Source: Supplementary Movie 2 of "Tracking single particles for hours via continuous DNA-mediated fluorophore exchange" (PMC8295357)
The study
The authors test a labelling method for following single molecules. Instead of one fixed dye, the target carries a single-stranded DNA "tracking handle" (TH) to which short DNA strands carrying the dye Cy3B ("imagers", free in solution) bind reversibly; up to six can bind at once. It is compared with origami carrying one permanent Cy3B dye.

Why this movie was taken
It shows raw data for the moving TH sample. There are no cells: flat rectangular DNA origami, each with one TH, are anchored by biotin and streptavidin to a supported lipid bilayer (99% DOPC, 1% biotinylated lipid) on glass, where they can diffuse in two dimensions. Single-panel greyscale TIRF image, 561 nm excitation; bright spots report Cy3B, and free imagers in solution add background. Clock printed from 0 to 600 s; 151 frames, so about 4 s apart (200 ms exposure). No scale bar; at the stated 130 nm per pixel the field is about 91 µm wide.

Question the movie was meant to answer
How do the number, brightness and positions of the fluorescent spots behave over 10 min of imaging?

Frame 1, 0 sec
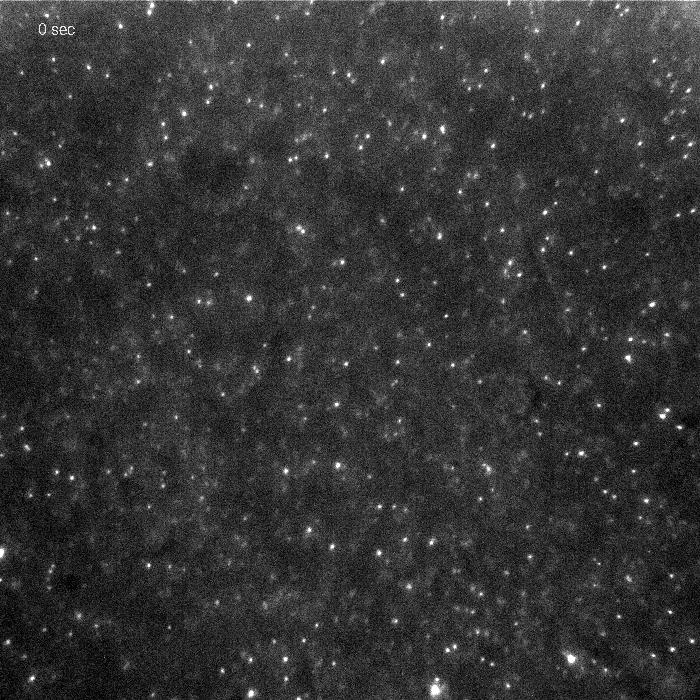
Each DNA origami is a flat raft held by biotin and streptavidin to biotinylated lipids, and because DOPC bilayers are fluid at room temperature, it should wander in the plane as its lipid anchors diffuse. Its single tracking handle carries no permanent dye. Short Cy3B imagers from solution hybridise to it, stay briefly and dissociate, and up to six can sit on it at once. A bleached imager can therefore be replaced by a fresh one, whereas an origami with one fixed Cy3B goes dark for good when that dye bleaches. The experiment asks whether this exchange keeps the handles visible for 10 min.

At the start, many handles are already loaded: a couple of hundred or so compact, mostly separate spots are scattered across the bilayer, sparse enough to follow individually. Their unequal brightness fits differing imager occupancy, though uneven illumination and movement during the 200 ms exposure could contribute. The few much larger, brighter spots near the lower edge are probably origami clusters or debris. Free imagers probably supply much of the haze between spots, and the faint, smeared patches may be fast-moving or out-of-focus molecules. One frame cannot show diffusion or exchange, so this is the baseline for spot number and brightness.

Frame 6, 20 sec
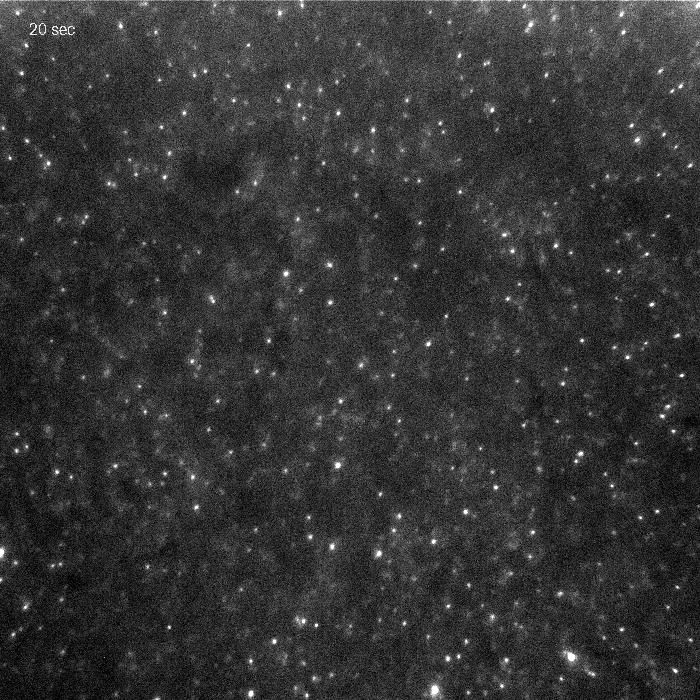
The origami are diffusing in the fluid bilayer, and their handles stay loaded while they move. Over 20 s most of the spot pattern is rearranged, with no common drift: neighbouring origami move independently, as expected for Brownian motion of lipid-anchored rafts. One bright origami in the upper middle can be followed tentatively, ending roughly 1.5 µm from its start. The 4 s gaps make individual identities uncertain, chiefly because a handle that drops its imagers vanishes and cannot be told from one that has moved on.

A minority, about one visible spot in five, barely move, including a bright spot just below the centre and the large spots near the lower edge. These are probably stuck to the glass or at bilayer defects, or are aggregates or debris. Because they hold still while their neighbours shift, stage drift cannot explain the rearrangement.

Spot number and typical brightness show no clear fall, so visible handles are not being lost quickly. This fits imager exchange but does not prove it, since 20 s may be too short for bleaching to show. Spots that appear or vanish could reflect imager binding or simply movement.

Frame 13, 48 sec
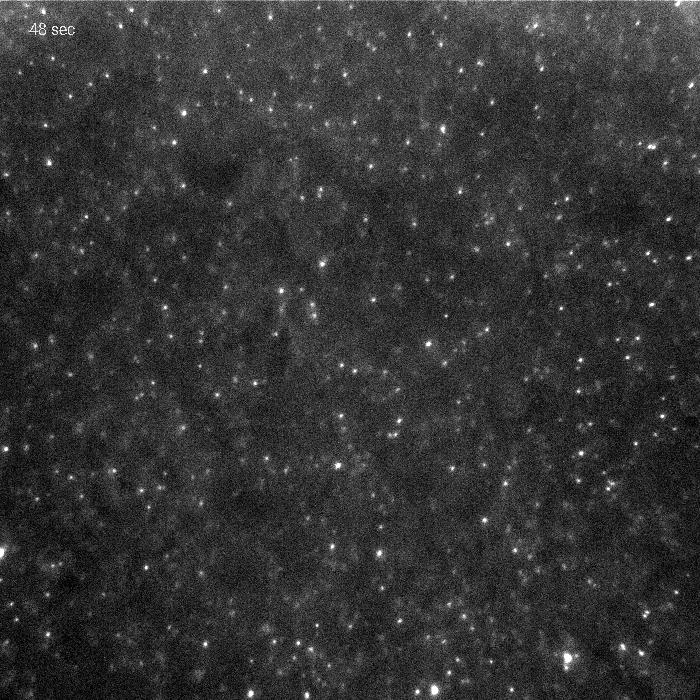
The origami keep diffusing, and the field stays populated because handles are not lost faster than they are replaced by binding or by arrivals. Most spots have rearranged again with no shared direction. Spot number and typical brightness vary between frames; the number of bright spots dips by roughly a tenth from the opening frames, too small to separate slow bleaching from fluctuation.

The immobile fraction is substantial: about 60 spots hold their positions through most of these 48 s, including ordinary-looking ones among the movers, not just the large bright ones. These are probably origami pinned at bilayer defects or to exposed glass, or imagers stuck to the surface.

Their fixed positions separate brightness from motion. One stationary spot right of centre drops to about half its brightness at 44 s and is bright again at 48 s. Such recovery fits imagers leaving and rebinding a handle, and irreversible bleaching of a single dye could not produce it. Dye blinking or a passing origami could, so it is suggestive only.

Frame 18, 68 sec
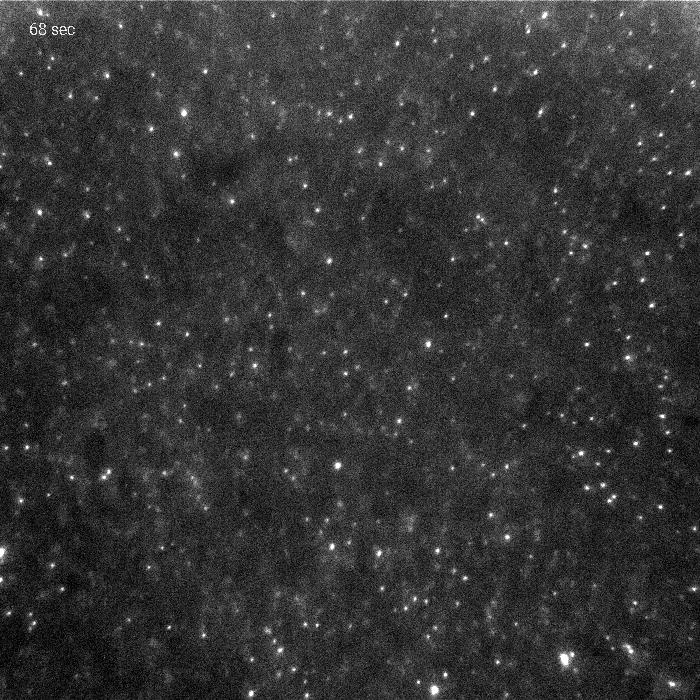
The handles stay populated while most origami diffuse, so the system still looks near a steady state: spot number and typical brightness at 68 s resemble those at 48 s, with only frame-to-frame variation. Mobile spots have rearranged again without a shared direction, while the pinned group, including the bright spot below the centre, keeps its positions.

The stationary spot right of centre gives the most useful evidence. It weakens from 56 s, is down to about half its brightness at 64 s, and is fully bright again at 68 s, repeating its earlier dip at 44 s. A second recovery at the same place makes a chance passing origami less likely, and one bleaching dye could not return. The handle has probably lost some imagers and bound fresh ones, although Cy3B blinking remains possible. Other pinned spots stay bright throughout, perhaps because several imagers overlap and their individual departures are masked; the brightest also saturate the display, which hides small losses. Some could be aggregates. Slow bleaching across the population cannot yet be excluded.

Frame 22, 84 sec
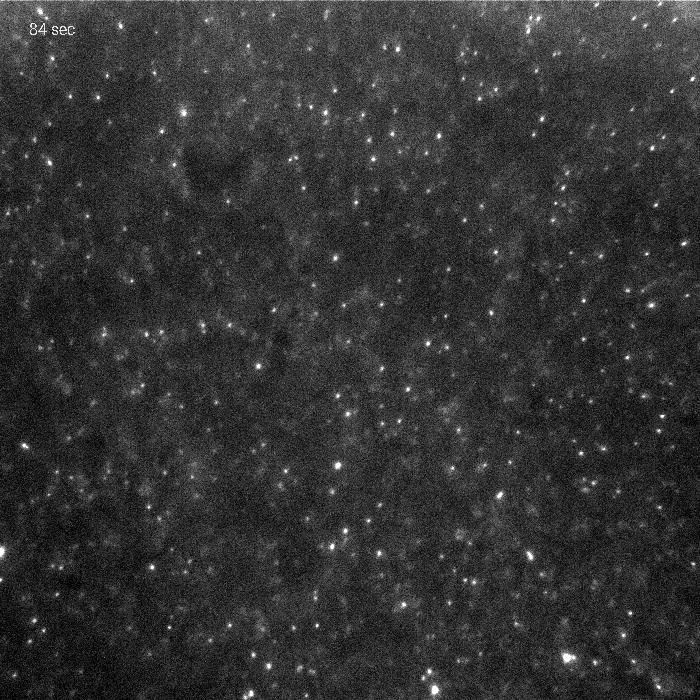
The handles remain loaded, and pinned ones show their brightness rising and falling independently, as expected if each gains and loses imagers on its own schedule. The pinned spot below the centre dims by about a third at 72 and 76 s and is brighter again from 80 s, without ever fading out, so some of its imagers stayed while others left. The spot right of centre drops from its 68 s peak but stays visible. Several pinned neighbours happen to weaken at 72 s, yet the pinned population as a whole holds its brightness then, which argues against a field-wide focus or laser change, though Cy3B blinking or a passing origami could contribute at a single site.

Most other origami keep diffusing. One bright origami near the pinned pair can be followed tentatively in roughly 1–2 µm steps, ending about 3 µm away. Total spot number is nearly unchanged by 84 s, but the brightest spots are somewhat fewer than in the opening frames, so some handles may already carry fewer working dyes.

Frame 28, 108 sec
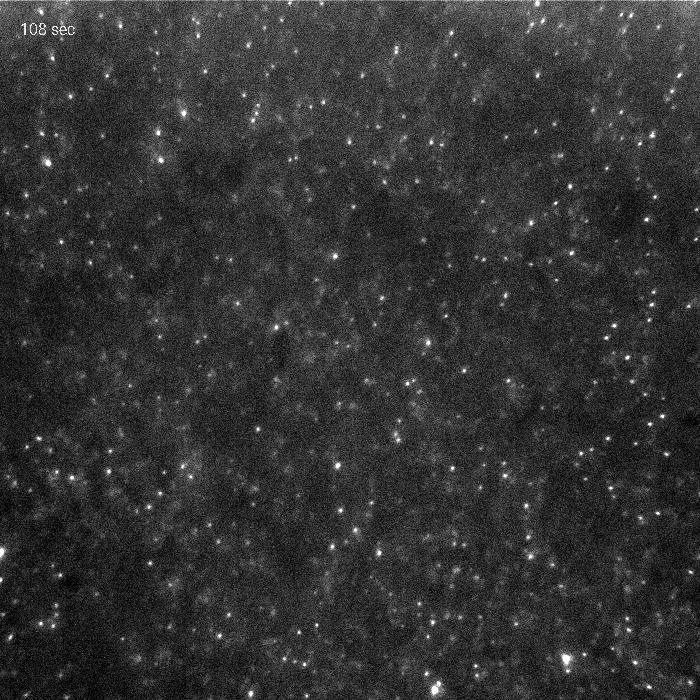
The handles stay loaded through 108 s, and the pinned ones again show that each keeps its own binding schedule. The pinned spot just right of centre falls sharply at 96 s, is back by 100 s and stays visible to 108 s, while the one below the centre is bright throughout. This further local recovery fits imager loss and replacement and rules out permanent bleaching of a lone dye there, though blinking remains possible.

Mobility ranges from pinned to freely diffusing. A bright origami below the centre stays within about half a micrometre until 96 s, then, if it is the same particle, moves about 1 µm per 4 s and dims. It may have been held transiently, perhaps by extra biotin–streptavidin links or a bilayer defect, but steps near 1 µm are ordinary here and a short lull could be chance. Most mobile origami move a little under 1 µm between frames, less than the distance to their neighbours, so what breaks their tracks is mainly handles fading from view. There is no shared drift, and total spot number shows no clear decline.

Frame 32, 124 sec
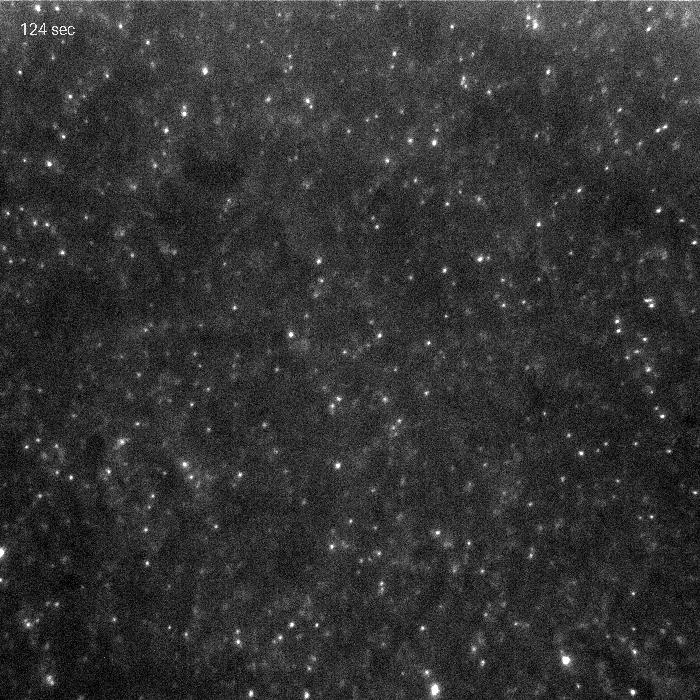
Neighbouring handles go on gaining and losing imagers independently. Two pinned origami in the lower middle, about 6 µm apart, change on different schedules: the right one is bright at 108 and 112 s and weakens to about half by 124 s, while the left peaks at 120 s and then drops back. The pinned spot right of centre also dims, yet the one below the centre stays bright. A shared focus or laser change is therefore unlikely. The fading handles are probably losing imagers, or their imagers are bleaching, faster than fresh ones bind. Neither has recovered yet, so their losses are not evidence of exchange.

Two bright origami near the centre can be linked tentatively. Each ends about 2 µm away after 16 s, one drifting left and the other right, as independent diffusion predicts. Their pace is typical of the mobile rafts, so nothing suggests they carry extra anchors. Total spot number shows no clear decline.

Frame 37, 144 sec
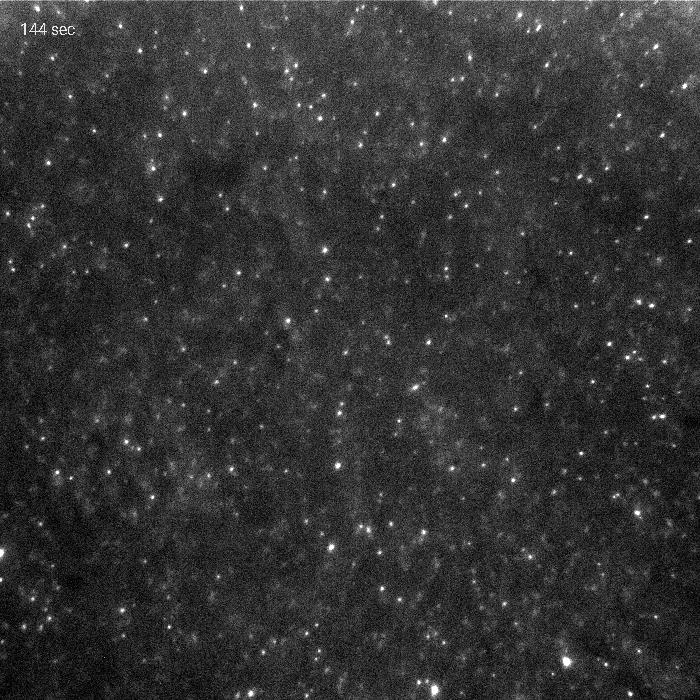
The handles regain brightness after fading, as expected if fresh imagers replace lost ones. The two pinned origami in the lower middle, unrecovered at 124 s, both brighten again. The right one strengthens from 128 s, is clearest at 140 s and weakens by 144 s. The left stays modest until 136 s, then is much brighter at 140 and 144 s, though a neighbour less than 1 µm away at 132 and 136 s may have merged with it. The first recovery is therefore the cleaner evidence for exchange, with blinking still possible. The pinned spot below the centre stays bright throughout.

One bright origami above the centre can be linked tentatively: it lingers within about 1 µm until 140 s, then shifts by roughly another micrometre, an ordinary path for a raft diffusing at this pace. A darker patch in the upper left, poor in spots, stays in place and is surrounded by concentric bright and dark rings. That pattern points to an optical shadow or interference in the illumination rather than a gap in the bilayer, although a defect beneath it is not excluded. Total spot number shows no clear decline by 144 s.

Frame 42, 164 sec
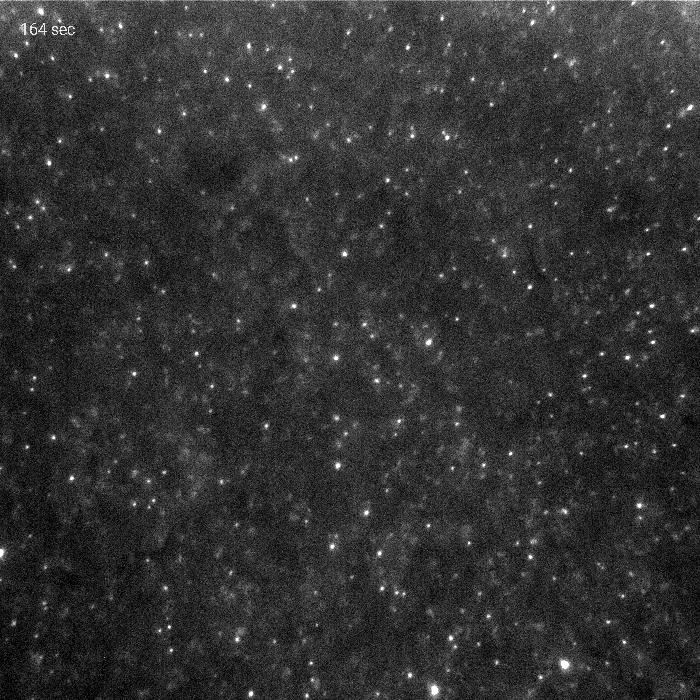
The handles keep exchanging imagers while their origami diffuse, so the field stays near its steady state. The right-hand one of the two pinned origami in the lower middle, fading at 144 s, strengthens again and is bright from 156 to 164 s. This second recovery at one site fits fresh imagers binding and argues further against permanent bleaching there, though blinking remains possible. The pinned spot right of centre fluctuates strongly, dim at 148 and 160 s but bright at 152 and 164 s, while the one below the centre stays bright throughout.

Not every brightening means imager binding. Just below that lower-middle pair, two close mobile spots nearly merge at 152 s, a single bright spot occupies the area at 160 s, and two dimmer ones lie there at 164 s. Two diffusing origami probably overlapped and separated, although their identity across the gaps is uncertain.

The mobile origami keep spreading without shared drift, and total spot number shows no clear decline.

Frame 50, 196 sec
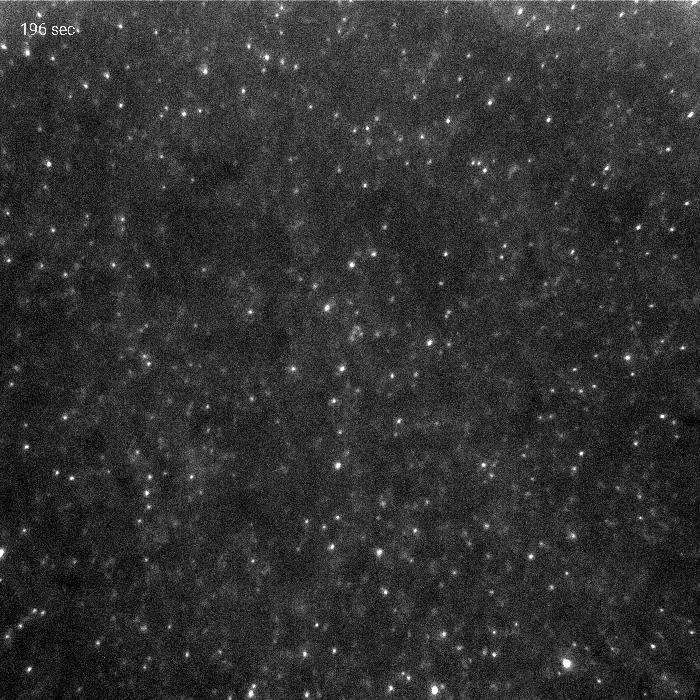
The handles can stay loaded while their origami move, and two bright origami above the centre now give the longest tentative tracks so far. One wanders downward and ends only about 1.7 µm from where it began. The other barely moves until 176 s, then shifts rightward in steps of up to about 1.5 µm, ending roughly 4 µm away by 196 s. Both remain bright in every frame over these 32 s. That fits overlapping imager residence, where one departure leaves others bound, but surviving dyes alone could also do it. Their pace matches the mobile population, whose typical step is a little under 1 µm per 4 s, a diffusion coefficient near 0.04 µm² per second. They are therefore probably ordinary rafts that stand out because they are bright, though small clusters are possible and the second may have been held briefly.

Pinned handles to the right of and below the centre, and the lower-middle pair, are still visible at 196 s. Total spot number shows no clear decline, so visible handles are still roughly balanced between loss and replacement.

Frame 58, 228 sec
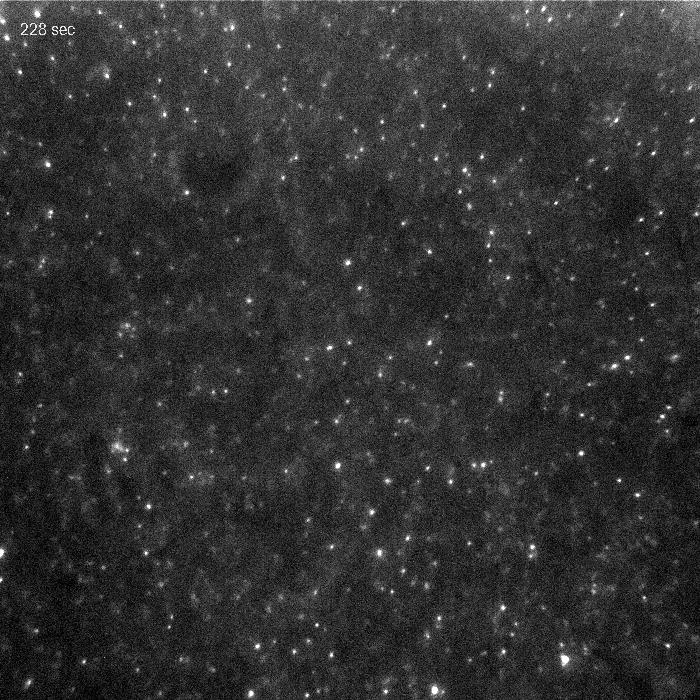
The handles keep their imager supply while individual origami diffuse. The two bright origami above the centre remain followable: the upper one wanders within about 2 µm, including back-and-forth steps of that size near 204 s, whereas the lower one stays within roughly 2.5 µm of its start until 220 s, then travels downward to end about 5 µm away at 228 s. The last moves are longer than usual, so it may have slipped free of a transient hold, or a neighbour may have been swapped in across the gaps.

Of the pinned pair in the lower middle, the left one dims after 200 s to about half and is still weak at 228 s, while its partner stays bright, so that handle has lost imagers or their dyes have bleached without full replacement yet. The pinned spot below the centre weakens around 212 s and recovers.

Clustered, hazy brightening left of centre coincides with faint fringes, so it may reflect uneven excitation or out-of-focus material rather than binding. Total spot number shows no clear decline.

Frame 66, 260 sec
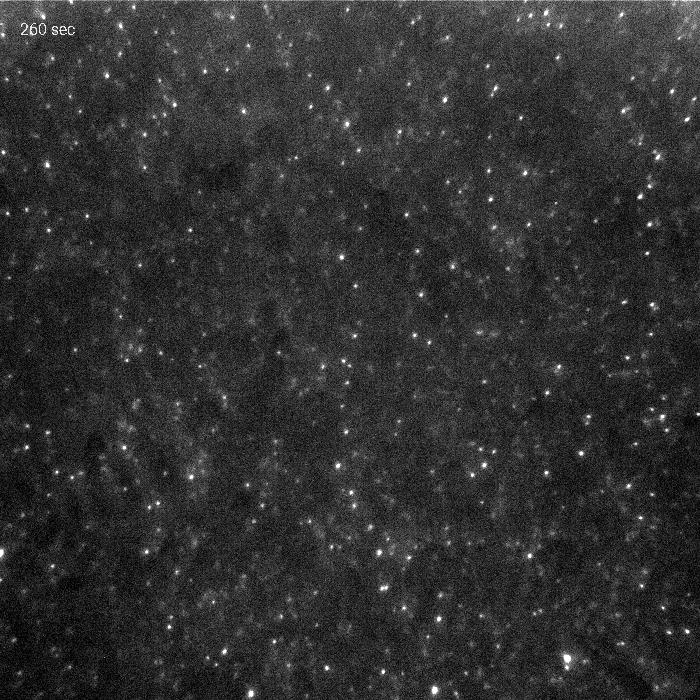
The handles are still being reloaded. The left pinned origami in the lower middle, weak at 228 s, brightens over the next few frames, stays bright to 252 s, slips at 256 s and is weak again at 260 s. This recovery, free of the close neighbour that clouded its brightening at 140 s, fits fresh imagers binding, with fewer bound when it dims. Blinking is still possible, but it would need to switch off and on over tens of seconds.

Another pinned origami, further left, does the opposite: it is weak at 244 and 248 s and brighter again from 252 to 260 s. The pinned spot right of centre dips at 240 s and peaks at 248 s, while the one below the centre stays bright, so each handle keeps its own schedule.

The upper bright origami above the centre, if still the same one, wanders a micrometre or two and ends near its start, still loaded. The fringes left of centre stay in place while the spots and haze over them change, so they are probably a fixed unevenness in the excitation, seen through drifting imagers and rafts, rather than a structure in the bilayer. Total spot number shows no clear decline.

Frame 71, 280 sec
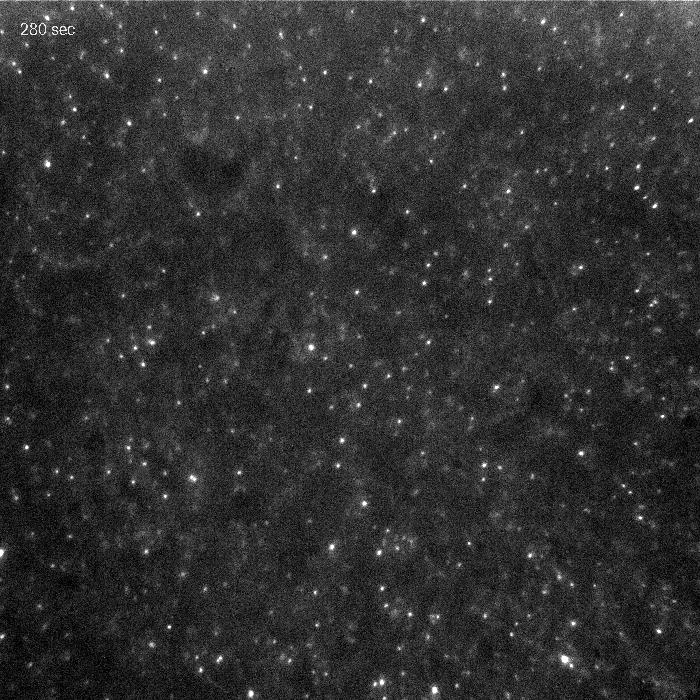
The handles can gain brightness while their origami travel, as expected if fresh imagers bind a moving raft. One origami just left of centre, linked tentatively, moves about 3 µm in modest steps and goes from dim at 260 s to bright by 276–280 s. A neighbour stays resolved beside it in the last two frames, so overlap with that neighbour does not explain the gain, though an identity swap remains possible. The upper bright origami above the centre stays loaded throughout while moving about 3.5 µm toward the upper edge in steps of roughly 1 µm or less.

Pinned handles still vary independently: one just right of centre nearly fades at 268 s and partly returns from 272 s, whereas the one below the centre peaks at 272 s and is weaker at 280 s. The left lower-middle handle, weak from 260 to 268 s, is bright again at 280 s. Total spot number shows no clear decline.

The dark upper-left patch and its rings keep the same place and outline once single-frame noise is set aside, which favours an optical cause over a bilayer gap.

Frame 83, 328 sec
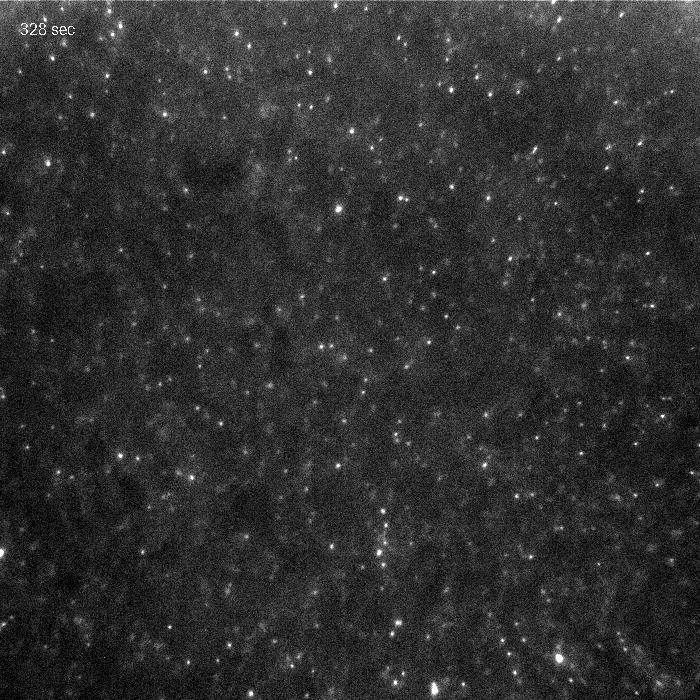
The handles keep cycling through imager loss and gain. In the lower-middle pinned pair, the left origami stays bright to 300 s, is weak at 304–308 s, bright again from 312 to 320 s, then weaker at 328 s. Its partner is also below its best at 304–316 s but climbs back as the left one fades, and is bright at 328 s. These offset recoveries at fixed sites again fit fresh imagers binding, with blinking still possible.

The origami left of centre that gained brightness by 280 s, if linked correctly, remains within about 2 µm and is clearly dimmer by 328 s, so it has probably lost imagers or their dyes have bleached. The upper bright origami stays loaded while drifting about 4 µm farther, as diffusion allows.

The large bright spot near the lower edge creeps about 0.7 µm while other pinned spots hold still, so it is probably a multiply anchored cluster. Bright spots are now slightly sparser, by about a tenth compared with the previous minute, the first sign that loading may be slipping.

